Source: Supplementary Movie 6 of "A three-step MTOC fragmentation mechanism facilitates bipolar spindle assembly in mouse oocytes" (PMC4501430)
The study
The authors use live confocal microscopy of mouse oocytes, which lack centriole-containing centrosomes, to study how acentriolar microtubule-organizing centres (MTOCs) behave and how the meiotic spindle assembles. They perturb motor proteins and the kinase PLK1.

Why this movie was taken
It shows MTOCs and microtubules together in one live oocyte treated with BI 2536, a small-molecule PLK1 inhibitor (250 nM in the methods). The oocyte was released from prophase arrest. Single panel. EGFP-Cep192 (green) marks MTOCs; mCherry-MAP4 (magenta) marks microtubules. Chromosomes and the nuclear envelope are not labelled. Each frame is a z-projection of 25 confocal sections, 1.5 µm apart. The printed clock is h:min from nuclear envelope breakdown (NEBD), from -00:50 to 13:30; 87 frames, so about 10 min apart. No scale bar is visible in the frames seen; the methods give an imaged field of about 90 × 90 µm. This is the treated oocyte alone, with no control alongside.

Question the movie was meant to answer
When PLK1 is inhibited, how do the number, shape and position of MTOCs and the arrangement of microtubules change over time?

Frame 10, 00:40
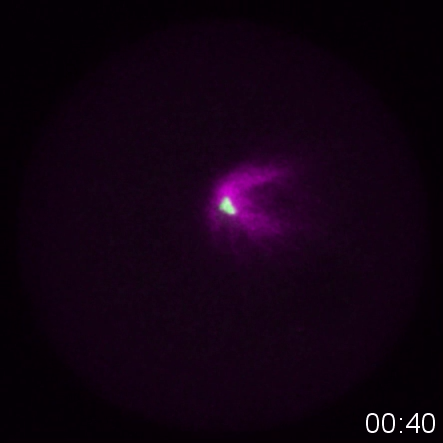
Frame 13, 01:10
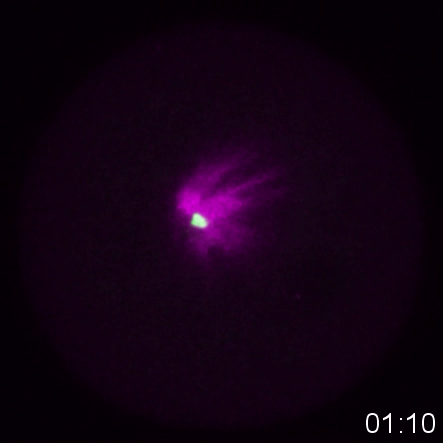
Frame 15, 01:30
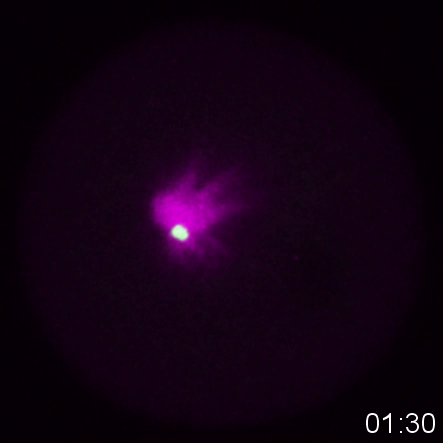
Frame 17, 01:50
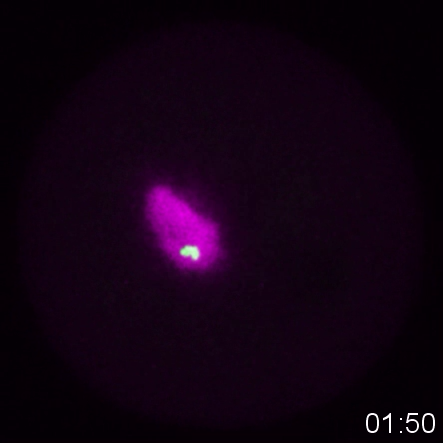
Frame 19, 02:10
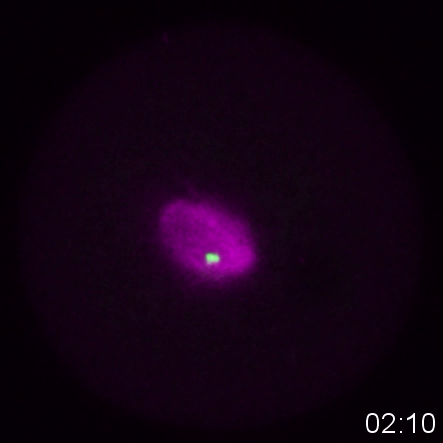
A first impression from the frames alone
The end without an MTOC may arise beside the MTOC, from a Cep192-free microtubule focus, not from the far tips of the fan. Frames: at 01:10 the densest MAP4 lies to one side of the MTOC. At 01:30 that spot grows into a compact mass. By 01:50 an elongated array spans from a tip close to that spot to a broad end carrying the MTOC, while the splayed fan fibres, which pointed elsewhere, have vanished. Established: acentrosomal poles can be built by minus-end clustering and antiparallel sliding. Inference: the second pole could be born next to the MTOC from clustered minus ends or a chromosome-linked focus, then pushed away, so bipolarisation starts by splitting from one neighbourhood without MTOC fission. The array then looks rounder at 02:20, so it may have tumbled and this lineage cannot be followed with certainty.

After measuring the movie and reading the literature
Microtubule focus beside MTOC, pole fate unknown
In one mouse egg cell with PLK1 blocked, a microtubule-dense spot beside the single organizing centre appears to move away over about 50 minutes into one tip of an elongating array, but the movie cannot show that this tip becomes the later spindle pole.

The missing tests come first. Whether the microtubule spot becomes the pole without an MTOC needs depth tracking and a pole marker, and the movie has neither. The only lineage test available came out against the reader, or ambiguous.

With PLK1 blocked, this oocyte keeps one compact MTOC that sends a one-sided microtubule fan through the former nucleus. In 7 of 7 frames from 01:00 to 02:00 a Cep192-negative MAP4 focus lies beside it. Its distance grows from about 4 to 12.7 µm at a bearing of 105-121 degrees while the fan sector shortens. So the reader saw something real. It was not new at 01:10, and there it only ties with the MTOC region in density.

The track is weaker evidence than it looks. The same linking rule gives loose outward tracks in 12 of 46 windows of this movie, and an equally straight one in the finished spindle. Dense MAP4 spots 2-8 µm from the pole are also common in the other inhibited oocyte.

Between 02:00 and 02:30 the array rounds up. The reader's end finishes near the MTOC, and the opposite end, 3.7 µm from the MTOC at 01:40, recedes smoothly to 27.9 µm by 02:50 as the Cep192-free end. Either the array tumbled and swapped ends, or the MTOC slid along it. The aspect minimum at the crossing suits a tumble; the smooth axis suits sliding.

Movie 5, the only other inhibited oocyte filmed, shows both kinds of sign. Two KIF11 foci sit 2.3-6.4 µm apart at the monopole at 02:50-03:10, then merge. The lasting second KIF11 focus grows at the far end of the array, from 15 to 73 grey levels. Fixed-bearing separation is found in 0 of 27 windows there and 0 of 4 in the untreated oocyte.

The source paper already states that the monopole splits unequally into a second, smaller pole, citing this movie, and that the weaker pole can lack detectable MTOCs. Its supplements show that KIF11 still loads and that all 18 scored inhibited oocytes become bipolar. That is the nearest known result, and it contains most of the reader's idea. What remains is a local detail in one oocyte: a microtubule focus near the MTOC that may be where the split starts. Its identity, cause and fate are untested. The original z-stacks, or a minus-end marker with Cep192, would decide.

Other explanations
1. Distal convergence of fan fibres. For: in Movie 5 (1 of 1) distal KIF11 rises from 15 (03:50) to 73 (05:10) grey levels after the far fan narrows, and MAP4 blobs lie 25-28 µm from the pole in several frames from 03:10. Against: paired KIF11 foci at the monopole in the same oocyte; in Movie 6 the fan sector shortens and no fan tip is seen becoming the f17 tip, at 10-min steps. About 30%.
2. Tilt, swing or texture: the spot is a bundle or a chance chain of blobs. For: projection only; far direction turned by 85 degrees in f14-17; 12 of 46 loose tracks; a later rotation here drops the aspect from 2.06 to 1.18. Against: steady bearing, seven of seven frames. About 25%.
3. The later pole comes from the opposite, lower-right end while the MTOC slides to the reader's tip. For: smooth recession f16-23, no angular jump. Against: aspect minimum at the crossing, as a tumble gives. About 45%, not exclusive of the above.
4. Chromosome mass. Against: text and Fig 5g place chromosomes towards the fibre ends. Not labelled here. About 5%.

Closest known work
PMC4501430 (source, opened): nearest; unequal splitting of the monopole into a second pole sometimes without MTOCs. Left as new: only the MAP4 focus and its path in one oocyte. Others, opened for passages only: PMC4319955, BI 2536 oocytes bipolarize late (3.7 vs 2.4 h) with less gamma-tubulin and pericentrin at poles; those passages do not say where the second pole starts. PMC5797964, inside-out assembly, array before aMTOC sorting; HSET instead of PLK1. PMC12457643, KIF11 dose limits elongation and MTOC sorting. PMC11602750, human "minor poles" from minus-end coalescence; it says mouse oocytes lack multipolar intermediates. Wu 2024 (Science) known only as cited there.

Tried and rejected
Saturation, oocyte drift, repeated frames: rejected. Second Cep192 body under the spot: none at gain 6, in a clipped display. Chance-track test: weakens the track. Blob detection in Movie 5: many MAP4 blobs lie 2-8 µm from the pole, so a dense spot beside a pole is common; this replaces my earlier by-eye statement. Axis and aspect could not separate tumbling from sliding. My earlier claim of two routes under one drug is withdrawn: each rests on one oocyte and Movie 5 shows signs of both.

